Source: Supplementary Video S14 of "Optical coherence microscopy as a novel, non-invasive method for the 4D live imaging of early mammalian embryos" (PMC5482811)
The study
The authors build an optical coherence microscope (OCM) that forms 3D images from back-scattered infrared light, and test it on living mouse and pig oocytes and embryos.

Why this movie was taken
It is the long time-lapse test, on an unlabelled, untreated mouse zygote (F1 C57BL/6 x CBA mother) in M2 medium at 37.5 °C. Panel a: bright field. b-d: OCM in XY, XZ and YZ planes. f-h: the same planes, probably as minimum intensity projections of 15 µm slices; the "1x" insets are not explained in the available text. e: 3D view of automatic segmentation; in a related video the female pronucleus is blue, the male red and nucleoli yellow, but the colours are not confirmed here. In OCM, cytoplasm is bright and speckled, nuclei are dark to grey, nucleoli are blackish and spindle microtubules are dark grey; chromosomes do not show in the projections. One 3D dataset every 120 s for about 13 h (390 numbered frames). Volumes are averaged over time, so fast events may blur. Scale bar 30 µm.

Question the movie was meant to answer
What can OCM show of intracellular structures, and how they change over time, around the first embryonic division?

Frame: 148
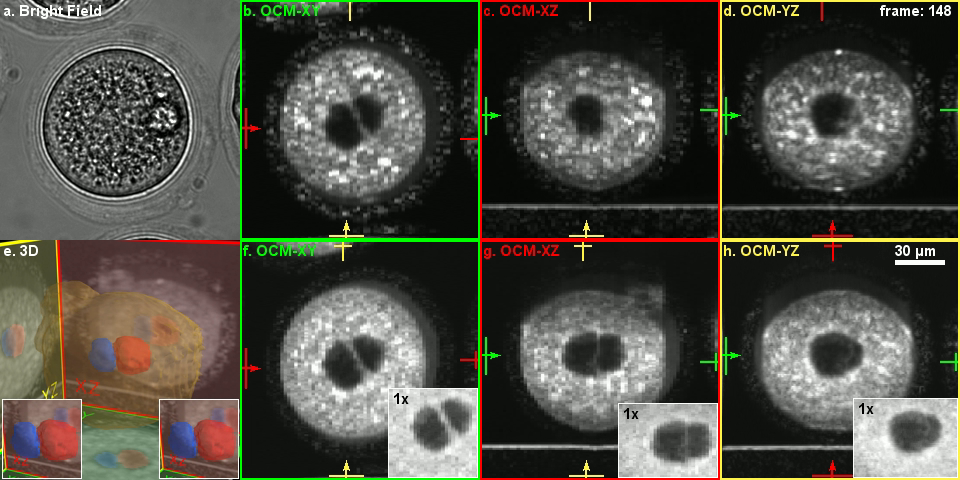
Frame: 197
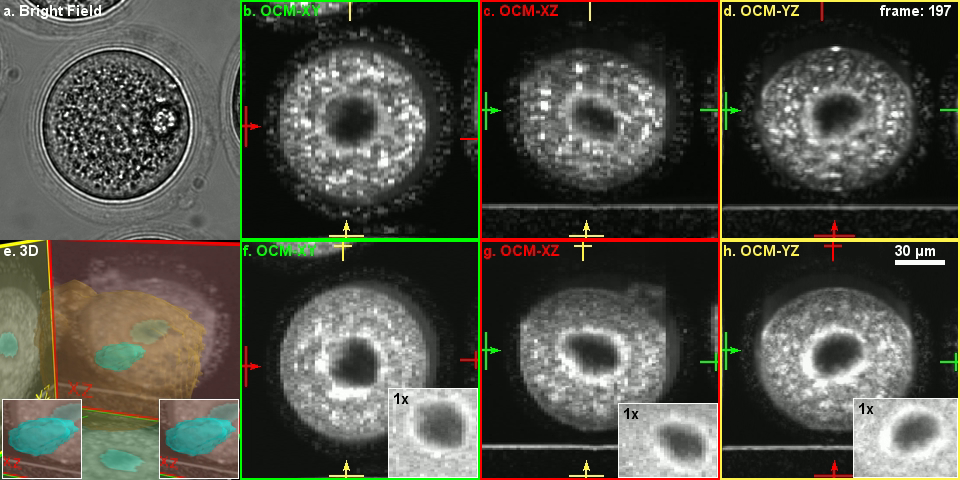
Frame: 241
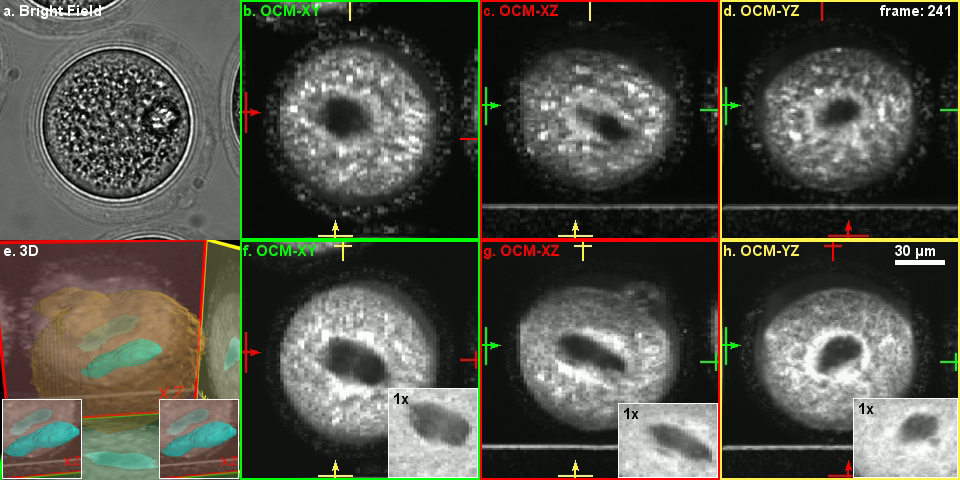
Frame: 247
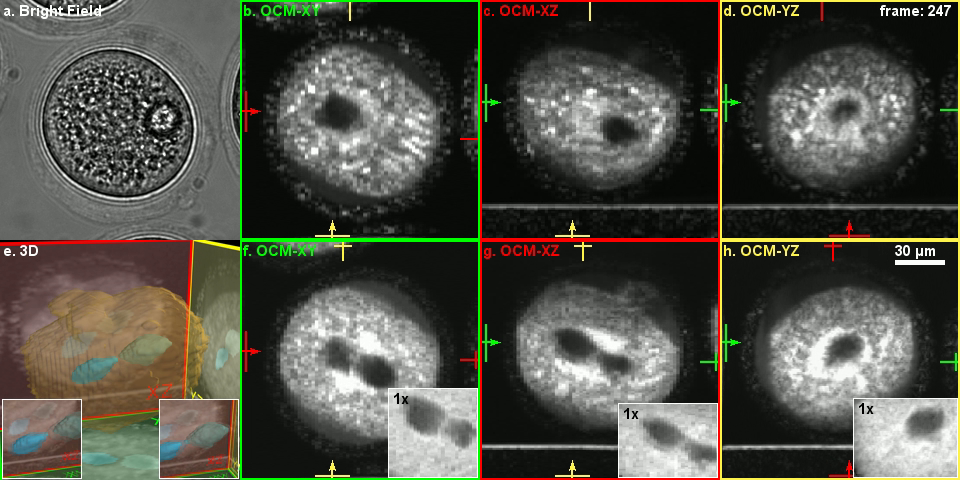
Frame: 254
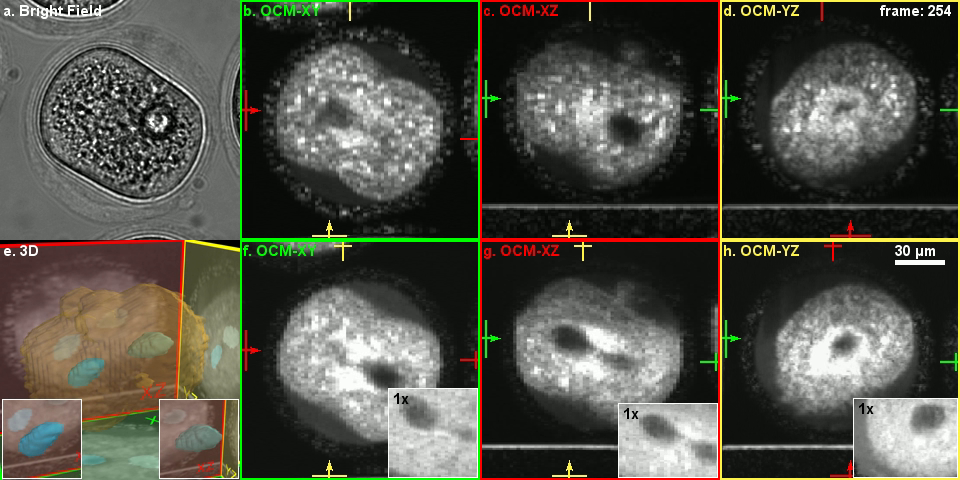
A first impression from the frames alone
First spindle forms at a steep angle to the pronuclear axis, so the cleavage plane roughly contains that axis. Seen: before mitosis the cytoplasmic layer between the pronuclei runs diagonally in XY. By frames 234-247 the spindle stretches in roughly the same direction as that layer, not along the line joining the pronuclei, and it also tilts in XZ. The furrow at 254-260 crosses the spindle. Inference: the plane of contact between the pronuclei may set the spindle axis, with the parental chromosome sets lying side by side along the spindle and each daughter taking half of both. Known: how pronuclear position relates to the first mouse cleavage plane has been debated. The notes describe both structures but do not compare their directions. This is one embryo, and the contents could rotate between the two stages.

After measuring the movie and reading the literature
First spindle tilts about 57° to pronuclear axis
In this one mouse zygote the first mitotic spindle formed about 57° away from the line joining the two pronuclei, an angle that chance alone would commonly give, and one other zygote shown in the paper divided closer to that line.

What cannot be tested comes first. Two zygotes cannot establish or exclude a rule; parental chromosomes are not visible; nothing marks the contents through envelope breakdown. The causal claim, that the contact plane sets the spindle axis, is therefore untested, and the available counts do not support it: the steep angle is seen in 1 of 2 zygotes.

In Video S14 the geometry is real. In late interphase the pronuclear axis is stable, rising to the right at about 29° in XY and almost level in XZ. In anaphase the two dark masses lie on a line falling to the right by 20-23° in XY and 24-25° in XZ. The 3D angle is about 57° (47-67° for an assumed 4° error), and 54-60° if the z scale is wrong by 30%. The furrow normal, 21-26° in XY, matches the spindle.

The stronger wording is loose. The layer runs at 56-58° in XY, about 35° from the spindle, and the pronuclear axis is about 33° out of the cleavage plane. Of random 3D directions, 56% differ by at least 56°, so one embryo at 57° is no evidence for a rule.

Fig. 6 shows what appears to be a second zygote. By eye, its spindle lies about 17-27° from the pronuclear axis, the other arrangement. The passages read give no such angle. S10 stops before breakdown, and captions indicate no other movie shows the division.

Some measurements go against my reading. Between frames 150 and 164 the band between the pronuclei appears to turn from about 60° to 42°, and the fitted long axis then sweeps towards the spindle. If the contents did turn by about 16°, the angle becomes about 74°, closer to the first reader's picture, though still common by chance. I do not rely on this, because the band is fading and the mass is nearly round then, but rotation stays open. The presumed polar body keeps its place, which does not test the contents. The XZ tilt settles by about frame 195, whereas the XY direction is unsettled until about 236, so the moment at which the axis is fixed is unknown. A slight elongation of the cell outline at about 40° is a possible cue, but the outline is clipped.

The debate is old. PMC6814755 credits Hiiragi and Solter with the pronuclear axis predicting spindle alignment; mouse ICSI angles fit no prevalent model simply; human zygotes include aligned and misaligned cases. What is new is one label-free 3D angle. The observation is partly confirmed; the causal reading is not supported.

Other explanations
1. First reader's model: contact plane sets the spindle axis, parental sets side by side. For: spindle nearer the plane (33°) than the pronuclear axis (57°), or about 16° from the plane if the late band direction is believed; mouse dual spindles with parallel axes are described in PMC8563290. Against: chance-level either way; Fig. 6 goes the other way (1 of 2); parental sets not visible. About 0.15.

2. Contents turn between frames 150 and 178, so the late interphase axis is not the relevant one. For: band 58° to 42°, fitted axis sweeps. Against: contrast and elongation are lowest exactly then, so both measures are weak. The presumed polar body keeps its place at 134, 200 and 240 (by eye), but it is outside the cell and does not test content rotation. About 0.2, may combine with 1.

3. Strict rule that the pronuclear axis defines the spindle axis (Hiiragi & Solter as summarised in PMC6814755). For: Fig. 6 (random P of ≤27° is 0.11). Against: S14 at 57°. About 0.05.

4. Cell shape (Hertwig). For: XY outline slightly long along about 38-42° before anaphase (about 3 of 76 px), within about 20° of the spindle. Against: tiny, outline clipped and partly hidden by the inset. About 0.08.

5. Projection artefact. XY and XZ combined, markers checked, z-scale error shifts the angle only 54-60°. About 0.02.

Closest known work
Nearest opened: PMC6814755 (passages; primates). It summarises Hiiragi & Solter 2004 as the apposed pronuclear axis being the best predictor of the mouse cleavage plane, defining spindle alignment; for primates it says a line along the pronuclear long axis predicts cleavage plane progression, and reports random spindle axes after ICSI. Same question; different species and method. What is left as new: one label-free 3D angle in one mouse zygote.

PMC11741683 (passages; mouse): sets out the competing models; its cleavage angles did not relate simply to the prevalent ones.

PMC13221487 (passages; human): scores cleavage plane as aligned (55) or misaligned (48) with the pronuclear axis in the fresh set, so both occur.

PMC8563290 (passages; bovine): cites mouse dual spindles aligned in parallel; no pronuclear-axis angle in the passages read.

PMC11194556 (passages; compressed mouse zygotes): spindle rotates with the cell during furrowing.

PMC4725770 (passages): metaphase chromosomes move little in mouse zygotes.

PMC11199590: opened, search terms not found.

Not opened: Hiiragi & Solter 2004; Reichmann 2018; Porokh 2024; Motosugi 2005 (PMC1091742, not in the collection). These could already contain such 3D angles.

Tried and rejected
Ellipsoid fits to the three slab views are near-isotropic at 160-195 and did not converge after 240, so anaphase mass centres were used. Pronuclear watershed failed in five frames between 20 and 120. The band's turn from 58° to 42° is reported but not relied on, because contrast collapses. First outline attempt merged inset and slice lines and is discarded; the second stopped on a formatting error; a check replaces both, with its XZ outline clipped by the scan field. Fig. 6 and the polar body position were judged by eye only.

